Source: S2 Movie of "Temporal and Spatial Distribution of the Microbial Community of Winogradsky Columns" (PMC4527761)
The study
The authors follow the microbial community of pond sediment (Sunset Lake, New York) incubated in light in Winogradsky columns, using 16S rRNA gene sequencing, and photograph a flat panel version.

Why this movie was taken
It records visible surface changes in a thin sediment panel between acrylic sheets (12 x 24 inches), kept at room temperature under fluorescent lamps. This is a zoomed view of the left side of the panel, one image every 24 h, covering 48 days (camera dates 2012/09/14 to 2012/11/01; the dates are wrong but serve as a 24 h stamp). Many file frames are repeats. Ordinary colour photography, no stains: the paper takes green pigmented colonies as likely Cyanobacteria, orange as iron oxide, and darkening of the enriched sediment as due to hydrogen sulfide production. A water leak at about the start let air into upper sediment and was stopped with clamps. No scale bar is visible in the frames supplied.

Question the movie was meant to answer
How do the pigmented areas on the sediment surface change in extent and position over these weeks, and is there a spatial pattern to the changes?

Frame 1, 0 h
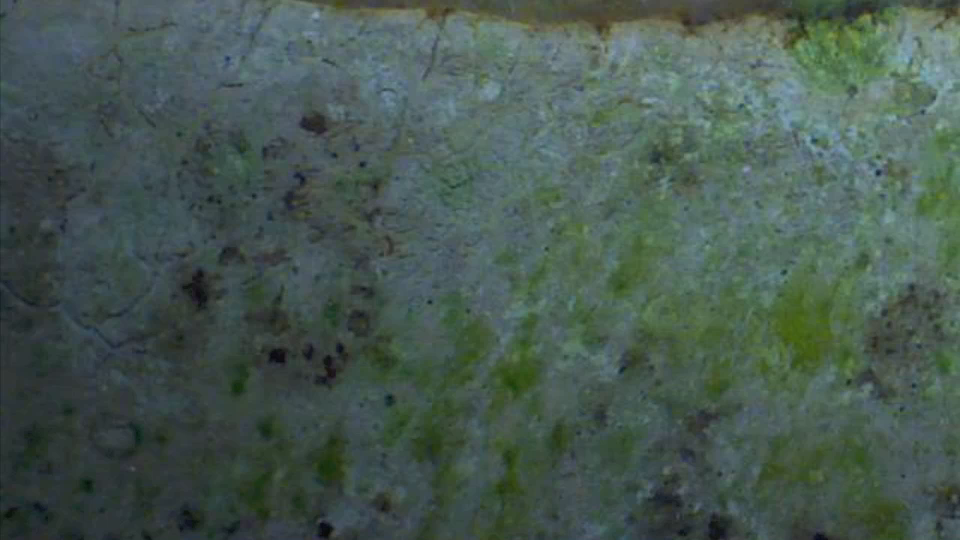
This panel holds a layered microbial ecosystem, powered by light and by organic matter in pond mud. In Winogradsky columns generally, phototrophs living against the lit wall fix carbon, and Cyanobacteria also release oxygen. Heterotrophs consume oxygen faster than it diffuses down, so deeper communities ferment and respire sulfate, releasing sulfide. Sulfide blackens mud as iron sulfide and can feed anoxygenic phototrophs, while iron reaching oxygen precipitates as oxide. The daily images test where pigmented populations expand, retreat or move as these gradients develop.

The community is already patchy rather than neatly banded. An iron-oxide rim follows the sediment's upper edge, consistent with oxygen meeting reduced iron there, and the leak that admitted air may have contributed. Pigmented phototrophs, likely Cyanobacteria, form diffuse colonies, densest in the middle and lower sediment toward the right, with a separate tuft just beneath the rim. Much of the upper left sediment remains pale, though shading there could hide sparse cells. Small dark spots, clustered at left and scattered along the bottom, are probably local iron-sulfide deposits around decaying matter, but debris or mineral grains would look similar. Colour alone cannot identify the organisms, and one frame cannot show which patches are growing.

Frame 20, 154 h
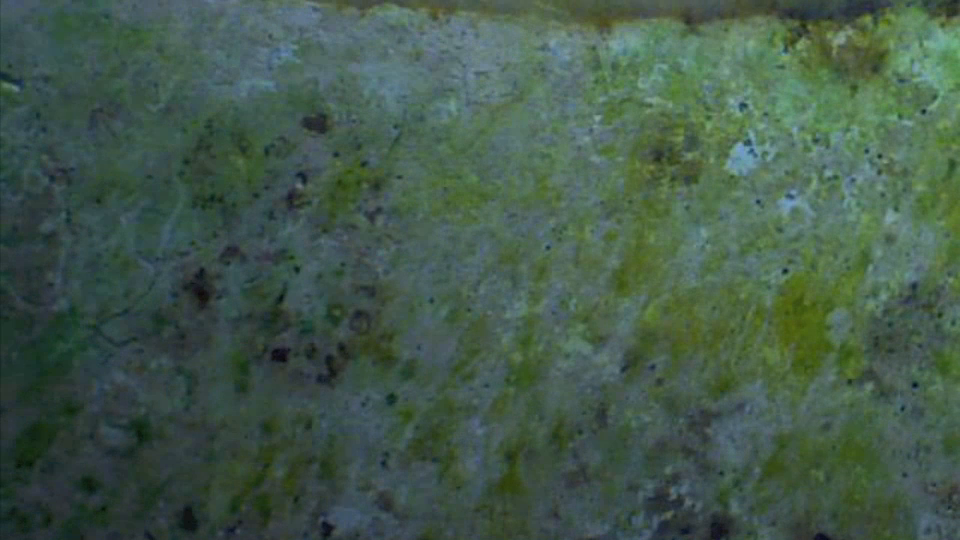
Phototrophs are spreading through the better-aerated upper sediment while some established colonies change state. Over six days pigmented cover extends from the tuft beneath the rim across the upper right and appears in the formerly pale upper left and along the left margin, most clearly between 49 and 81 h. New growth fits this, though gliding filaments or cells migrating to the lit wall could contribute.

In that same interval the tuft's centre turns rusty while its surroundings stay pigmented. Oxygen from its own photosynthesis may have precipitated iron there, or the older cells may be dying. The mid-depth colonies hold position but shift gradually toward a yellower tone, perhaps through pigment loss under nutrient limitation or a change in community. Bare patches appear in the upper right by 130 h, an abrupt change that suggests gas pockets or detaching biofilm. The dark spots at left barely move or enlarge, so there is no visible advance of sulfide blackening there.

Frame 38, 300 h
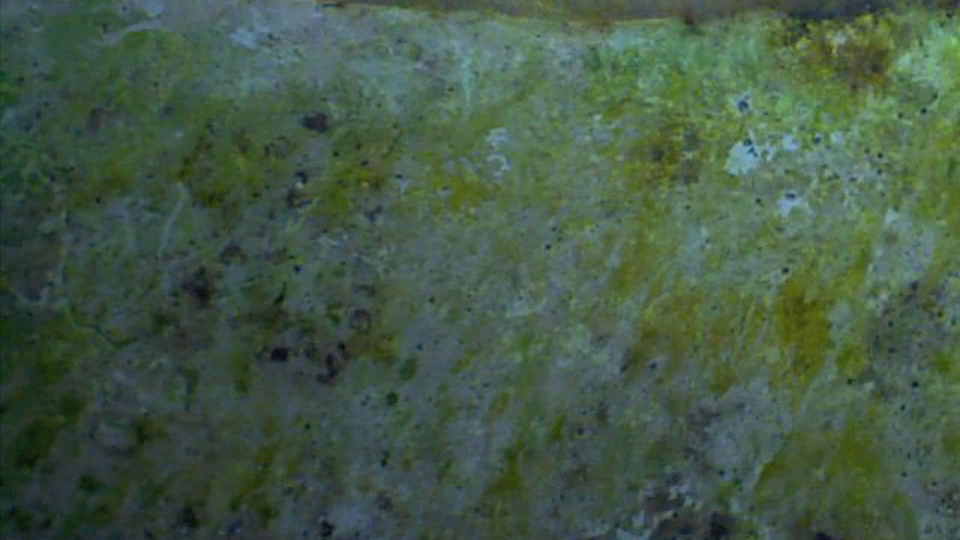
The phototroph community is still spreading on the left while its older colonies on the right change in place. Green growth thickens along the left margin and across the upper left until about 283 h, so the first week's expansion had not finished. Colony outlines at mid-depth on the right stay almost fixed, while their tone drifts steadily from yellow-green to ochre. The same ochre appears in patches across the upper-middle sediment and among the dark spots at upper left, so the shift is not confined to one colony. Probably phycobilins and chlorophyll are being lost faster than carotenoids; in culture, nitrogen-starved cyanobacteria dismantle their phycobilisomes and turn yellow within days (PMC6722726). Iron oxide forming in oxygen the cells release, or replacement by other phototrophs, could look the same.

Thin cover below the centre becomes sparser, while cells just beneath the rim at right stay green. The largest older bare patch keeps its outline but gains a faint green film, as if cells were resettling it. A small new one opens in the upper middle between about 203 and 227 h. At 300 h a pale strip cuts through the upper-left green colony where growth was intact at 292 h, too abrupt for gradual cell death; detachment, gas or a burrowing animal could open it. The dark spots hold position, so sulfide blackening still shows no advance.

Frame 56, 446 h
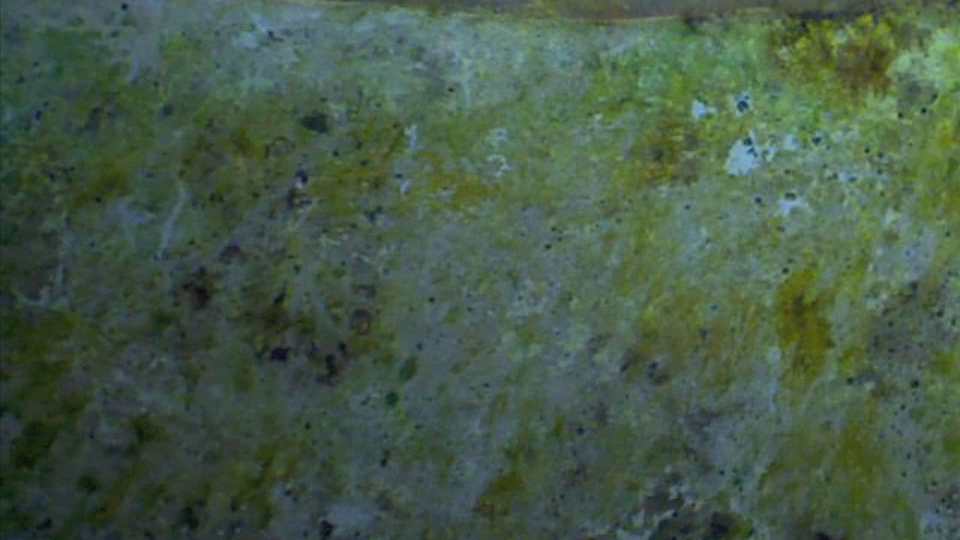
The phototroph community keeps its overall extent but is shifting its weight toward the upper right. Strongly yellow-green cover stays near 29% of the sediment, yet the tuft beneath the rim turns yellower and its bright area about doubles, while the compact ochre colony at mid-depth begins to shrink in place, along with the thin cover beside it. Better growth near the aerated top and nutrient loss below would fit. Cells gliding to better conditions is another route, since filamentous mat cyanobacteria elsewhere glide toward light (PMC4561352), but no moving cells are resolved here. Yellowing also reaches the left margin, where green growth turns olive.

The upper-left green colony is broken up. The pale strip near the rim widens by 325 h and fans into a branched clearing by 349 h, which then persists and leaves isolated green remnants. Other bare patches open abruptly: a narrow one in the upper middle by 349 h, and one beside the older upper-right gaps between 349 and 373 h. The largest older gap loses its faint green film again. Sudden opening that then holds fits gas parting the film from the wall, or the film peeling, better than gradual death; tunnelling animals could also make the branched one. The dark spots again show no spread.

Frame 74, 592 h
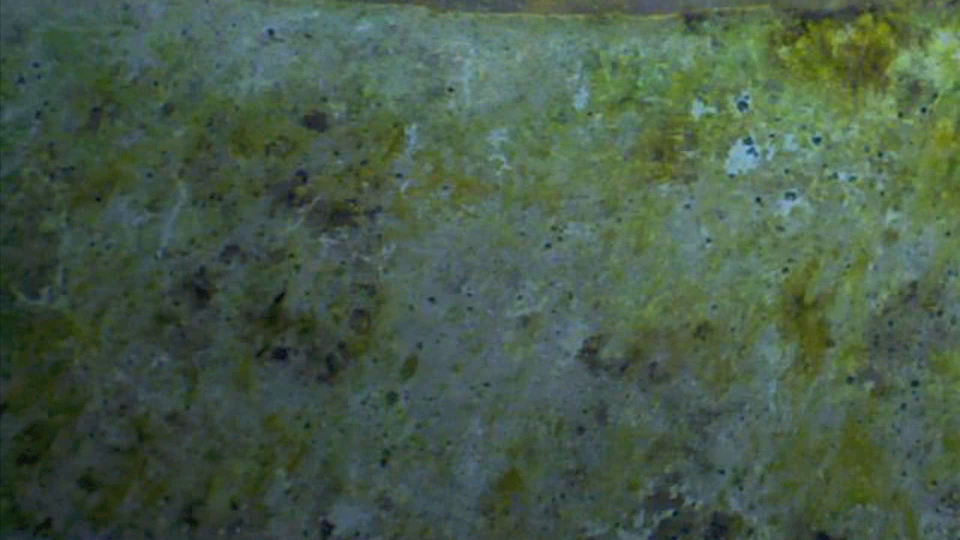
Anoxic, sulfide-producing patches are probably starting to reach the wall within the phototroph zone, the first clear darkening here after weeks of little change. A brownish-dark patch among the older spots in the upper-middle sediment darkens from about 519 h and deepens every day through 592 h. Another at mid-depth, left of the ochre colony, darkens gradually from about 470 h. Decaying biofilm could feed local sulfate reducers, whose sulfide would form iron sulfide, but dark pigmented cells or loss of the covering cells could look similar. Growth over days fits mineral deposition better than a sudden tear in the film. The darkening is patchy rather than a rising front.

Phototroph cover also begins to clear from the centre, where grey sediment slowly widens, and the compact ochre colony loses roughly a quarter of its strongly coloured area. Nutrient exhaustion, grazing, lysis, sulfide or dispersal could each explain such loss. The tuft moves the other way: its rusty centre becomes yellower and its bright area grows by about half, perhaps through phototroph regrowth over the iron oxide or its reduction. A new bare patch beneath the rim opens by 495 h, enlarges by 519 h, then stays, again fitting gas or detachment.

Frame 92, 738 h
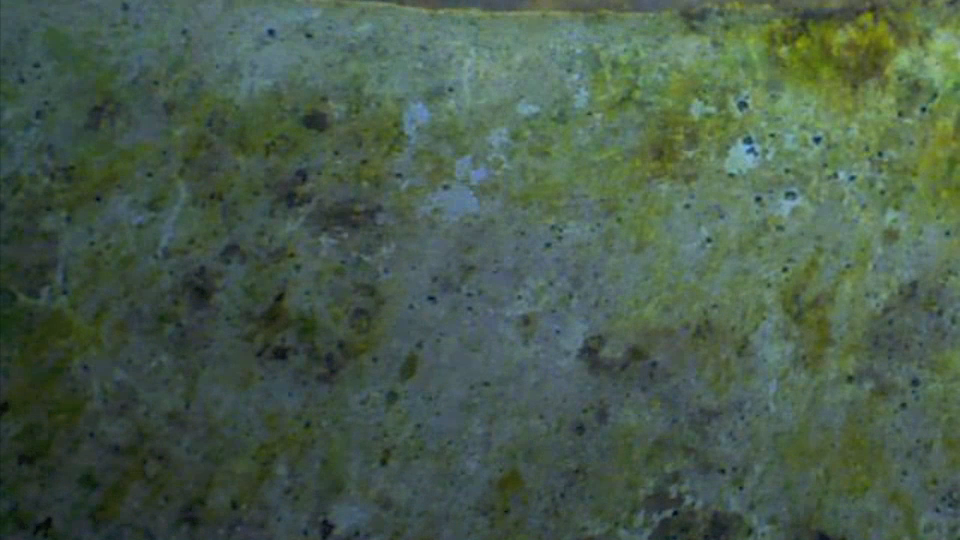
Phototrophs are disappearing from the centre, so a grey cleared zone now widens between the dark patches while the upper right stays well covered. The ochre growth left of centre fades first and yellow-green cells immediately to its right persist, giving the clearing an advancing edge. Grazers, lytic or predatory microbes, sulfide or nutrient exhaustion spreading outward could all make such an edge. The compact ochre colony at mid-depth on the right also keeps shrinking, while the tuft beneath the rim enlarges further.

The upper-middle film is also breaking open physically. A small bare patch emerges beneath the rim by 641 h. Another opens between 665 and 690 h at the narrow older gap, and further openings cut into the ochre growth below it by 714 h, broadening by 738 h. Enlargement within a day fits trapped gas parting the film from the wall, or the film peeling; the images cannot separate these or name a gas. Meanwhile the oldest upper-right gap slowly turns greener, so cells can resettle a bare wall.

The upper-middle dark patch deepens until about 649 h, then holds. The mid-depth one becomes more broken, with a paler interior, so suspected sulfide production remains local rather than forming a rising front.

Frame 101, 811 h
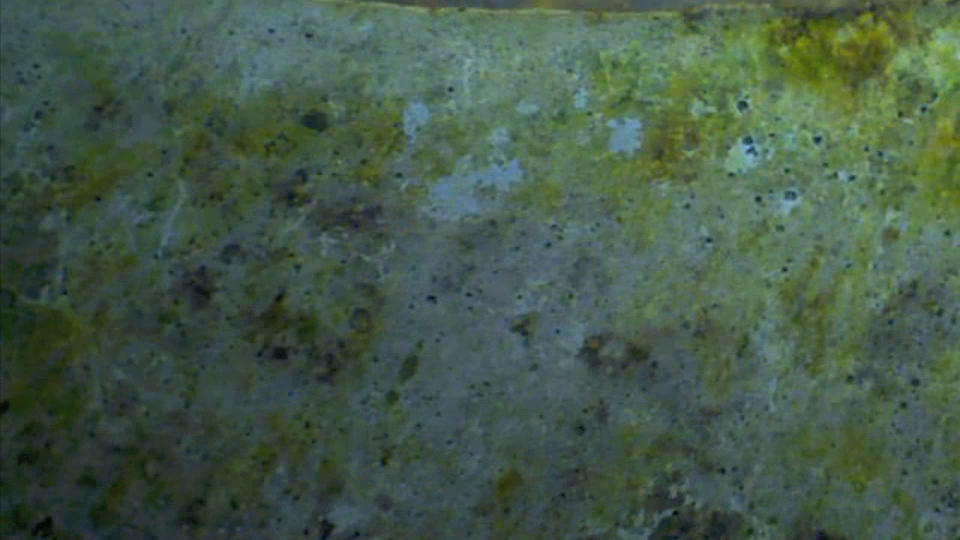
The phototroph film keeps parting from the wall in sudden steps, through gas build-up or peeling. Separate lobes in the upper-middle sediment join into one opening by 763 h. That opening then pushes sideways into neighbouring yellow-green cover by 787 h, and a new gap appears beside the rusty upper-middle patch by 811 h. Between steps the margins barely move, as expected if cohesive sediment and biofilm pin a bubble until pressure breaks through, although a peeling film could also fail in jumps.

Below the openings a slower process continues. Yellow-green cover thins day by day on the right side of the grey centre, so the cleared zone is widening, not static. Brownish streaks strengthen in the cleared sediment just under the large opening, and a small spot left of the broken mid-depth patch darkens steadily through the interval, perhaps as local sulfate reducers form iron sulfide around decaying matter. The larger mid-depth dark patch stays in place. Darkening therefore appears where cover has already thinned: loss of oxygen-producing cells would let sulfide reach the wall, though thinner cover also exposes whatever lies beneath.

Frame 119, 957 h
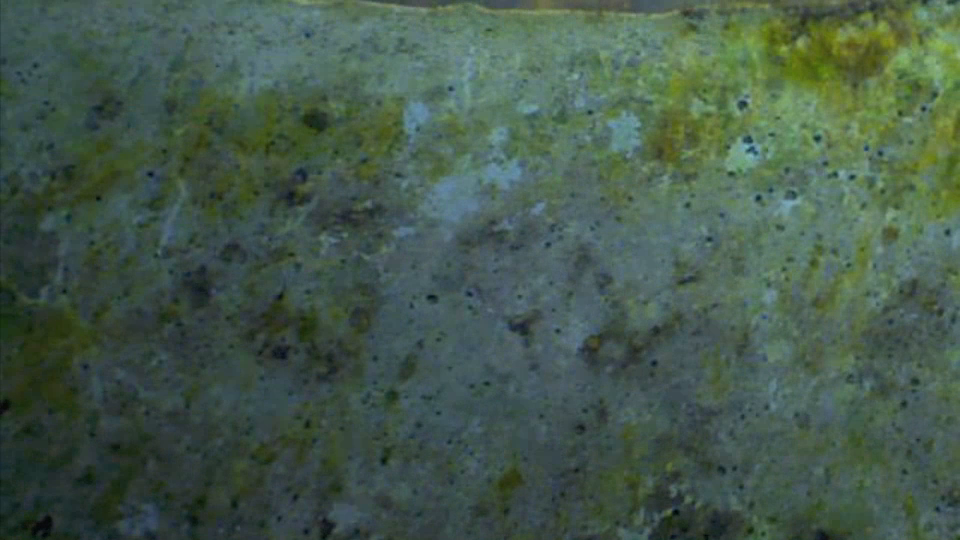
The cleared, probably more reducing zone is gaining ground in the centre as phototroph cover withdraws toward the upper right. Yellow-green growth between the gas-like openings and the mid-depth dark patch thins day by day, leaving grey sediment. The brownish streaks below the large opening reach nearly full strength by about 890 h, joined by smaller spots to their right. The mid-depth dark patch extends up and right by 957 h. There the cover had been fading for weeks before the sediment darkened, from about 890 h. That lag suggests dying phototrophs feed sulfate reducers while less photosynthetic oxygen holds sulfide back, favouring new iron sulfide over simple exposure of mud that was already dark. The darkening forms scattered patches, not a front.

The lower-right ochre colony fades markedly and the rusty upper-middle patch begins to pale, while the tuft beneath the rim is now near its greatest extent, so loss remains uneven. Small gaps open below the large opening by 860 h and to its left by 884 h, but its main lobes stop spreading and the lower one dulls. The oldest upper-right gap is now greenish throughout, which suggests cells have recolonised it rather than that gas still fills it.

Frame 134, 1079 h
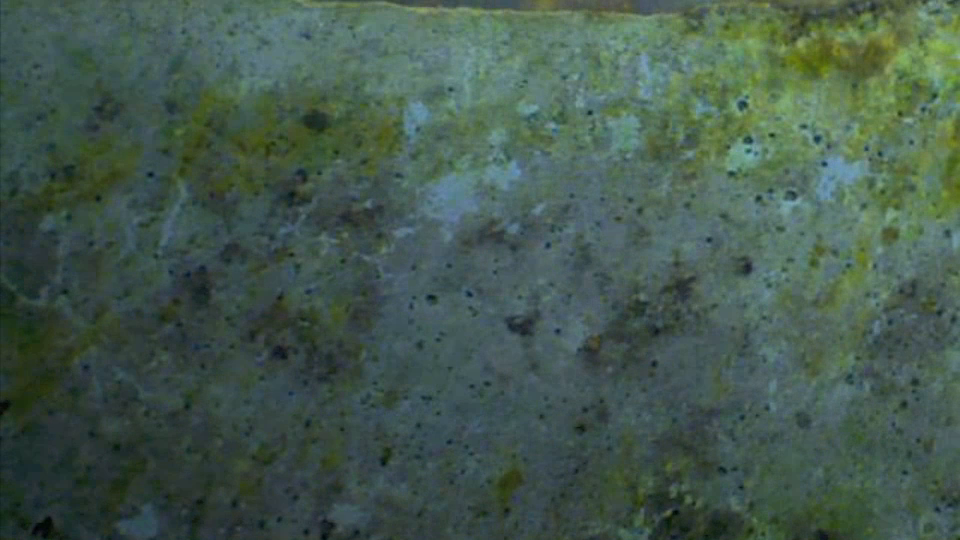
Sulfide-producing microbes are probably extending their anoxic patches up and to the right from mid-depth, as phototroph cover above them thins. The large dark patch grows by roughly 60% in that direction, and a separate spot beyond it appears by 1022 h and darkens through 1055 h. That spot forms in already sparse cover, which favours new iron-sulfide deposition over unmasking of old dark mud, though local loss of covering cells remains possible.

Nearer the top, the rusty upper-middle patch loses about half its colour over the interval. Iron reducers may be dissolving its oxide as oxygen falls, or sulfide may be reacting with it; loss of ochre cells would look similar. The tuft beneath the rim, until now the strongest growth, shrinks and pales. In contrast, the lower-right sediment, where the ochre colony had faded, gains a fresh green film from about 1014 h, clear by 1063 h. New growth or cells returning to the wall would fit, so retreat to the upper right is not the whole pattern.

A gap opens at right by 1038 h, enlarges by 1055 h, then holds, again fitting gas or peeling. The older gap beside the rusty patch turns greenish, suggesting phototroph recolonisation or wet film returning.

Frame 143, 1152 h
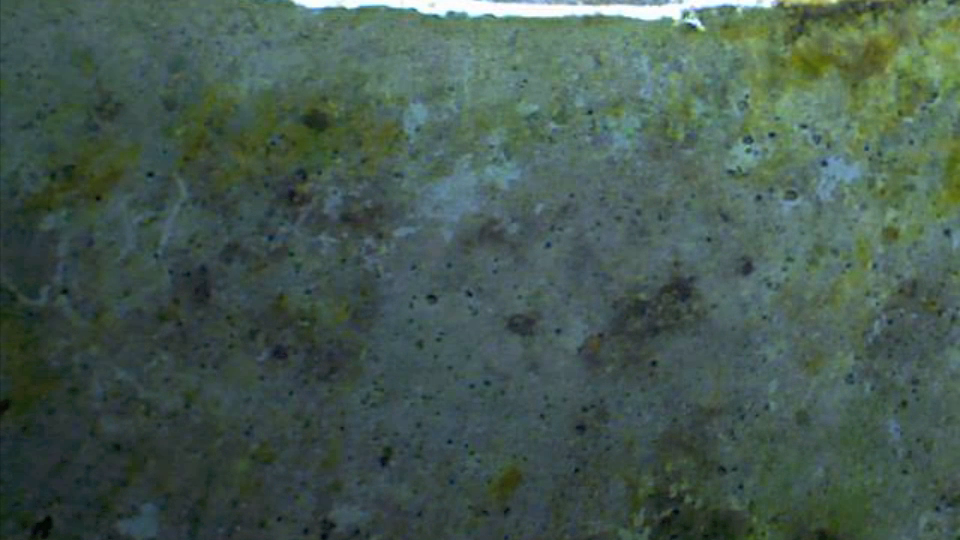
The phototroph community keeps losing its upper strongholds while the probable sulfide-producing patch still gains ground. The rusty upper-middle patch fades almost into grey sediment by 1152 h, consistent with continued iron reduction or loss of ochre cells, and the tuft shrinks further. Growth along the left margin also thins. The large mid-depth dark patch expands by about another quarter, with yellow-green flecks inside it suggesting that some phototrophs persist there, perhaps sulfide-using ones. The fresh green film at lower right remains.

The large upper-middle opening dulls and loses its sharp edge, and the gap beside the rusty patch breaks up, so gas is probably escaping or wet film returning. Above the sediment, the space turns bright between 1079 and 1103 h, hiding the oxide rim. The full-panel movie shows the overlying waterline, which had been sinking for weeks, standing higher again in that same daily step, so the water was probably topped up. The fading began earlier, so this cannot have started it.

Over 48 days, pigmented cover spread, yellowed, intensified at upper right and then cleared from the centre outward, while darkening grew from scattered sites in the thinned zone rather than as a rising front.

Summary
The panel holds a light-powered microbial ecosystem. In Winogradsky columns generally, phototrophs at the lit wall fix carbon and some release oxygen, while buried microbes consume oxygen, ferment and reduce sulfate and iron.

At 0 h, green growth, probably Cyanobacteria, was densest in the middle and lower right, with a tuft beneath the iron-oxide rim. It spread through the upper right first and reached the upper left and left margin by about 283 h, while older colonies turned ochre, perhaps through pigment loss, a change in community or iron oxide. Strongly yellow-green cover rose from about 7% of the sediment to 29% at 332–478 h. The compact mid-depth colony then shrank in place while the tuft grew until about 960 h. The centre cleared to grey from about 500 h, and by 1152 h strong cover was back to about 9%.

Brownish-dark patches, probably iron sulfide, appeared from about 470–520 h and enlarged in the centre through 1152 h. Sudden openings, perhaps trapped gas or peeling film, grew most between 641 and 811 h and later dulled. A fresh green film appeared low at right from about 1014 h.

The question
Pigmented cover expanded, changed colour in place, then withdrew with a clear spatial order. Loss began in the lower centre, and the edge of the grey zone moved right and upward, at very roughly 2–5 mm per day if scaled from the panel height in the full-panel movie. Upper-right growth intensified while the centre faded, then faded last. Colonies themselves faded where they stood, so distribution shifted through local gain and loss more than visible migration. Remnants stayed in ochre growth at upper left, along the left margin and low in the panel. Darkening spread from scattered sites, in the centre after cover had thinned, rather than as a rising front.

The movie answers this well for extent and position, but colour cannot identify organisms or chemistry, and small changes in exposure limit comparison of faint cover.

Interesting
The central clearing widened for weeks with an advancing edge. Other views of this panel are described by the authors as plaque-like clearing from central points. Lysis, predation, grazing, sulfide or nutrient exhaustion could drive it; similar spreading patches in Antarctic mats were linked to fungi, although viral lysis had been suspected (PMC4789741). Confidence in the pattern is high, in any cause low. Sequencing and microscopy across the edge, with transfer of filtered and unfiltered edge material to intact film, would separate these.

At mid-depth, cover faded for weeks before the sediment darkened from about 890 h. Loss of photosynthetic oxygen may let sulfide reach the wall. Confidence is moderate. Oxygen and sulfide microelectrodes along the edge, with local shading of healthy film, would test it.

Abrupt openings (300–349 h at upper left; 641–811 h in the upper middle) may be gas or peeling film. The oldest upper-right gap later turned green, so bare wall can be resettled. Confidence in gas is low. Side-view imaging and gas sampling would decide.

The tuft's centre turned rusty by 89 h and yellower by 592 h, and the tuft then shrank after about 960 h. It may have precipitated iron with its own oxygen, later regrown over the oxide or lost it to reduction. Confidence is low to moderate. Pigment spectra and Fe(II)/Fe(III) measurements over time, with photosynthesis blocked in a control, would distinguish these.

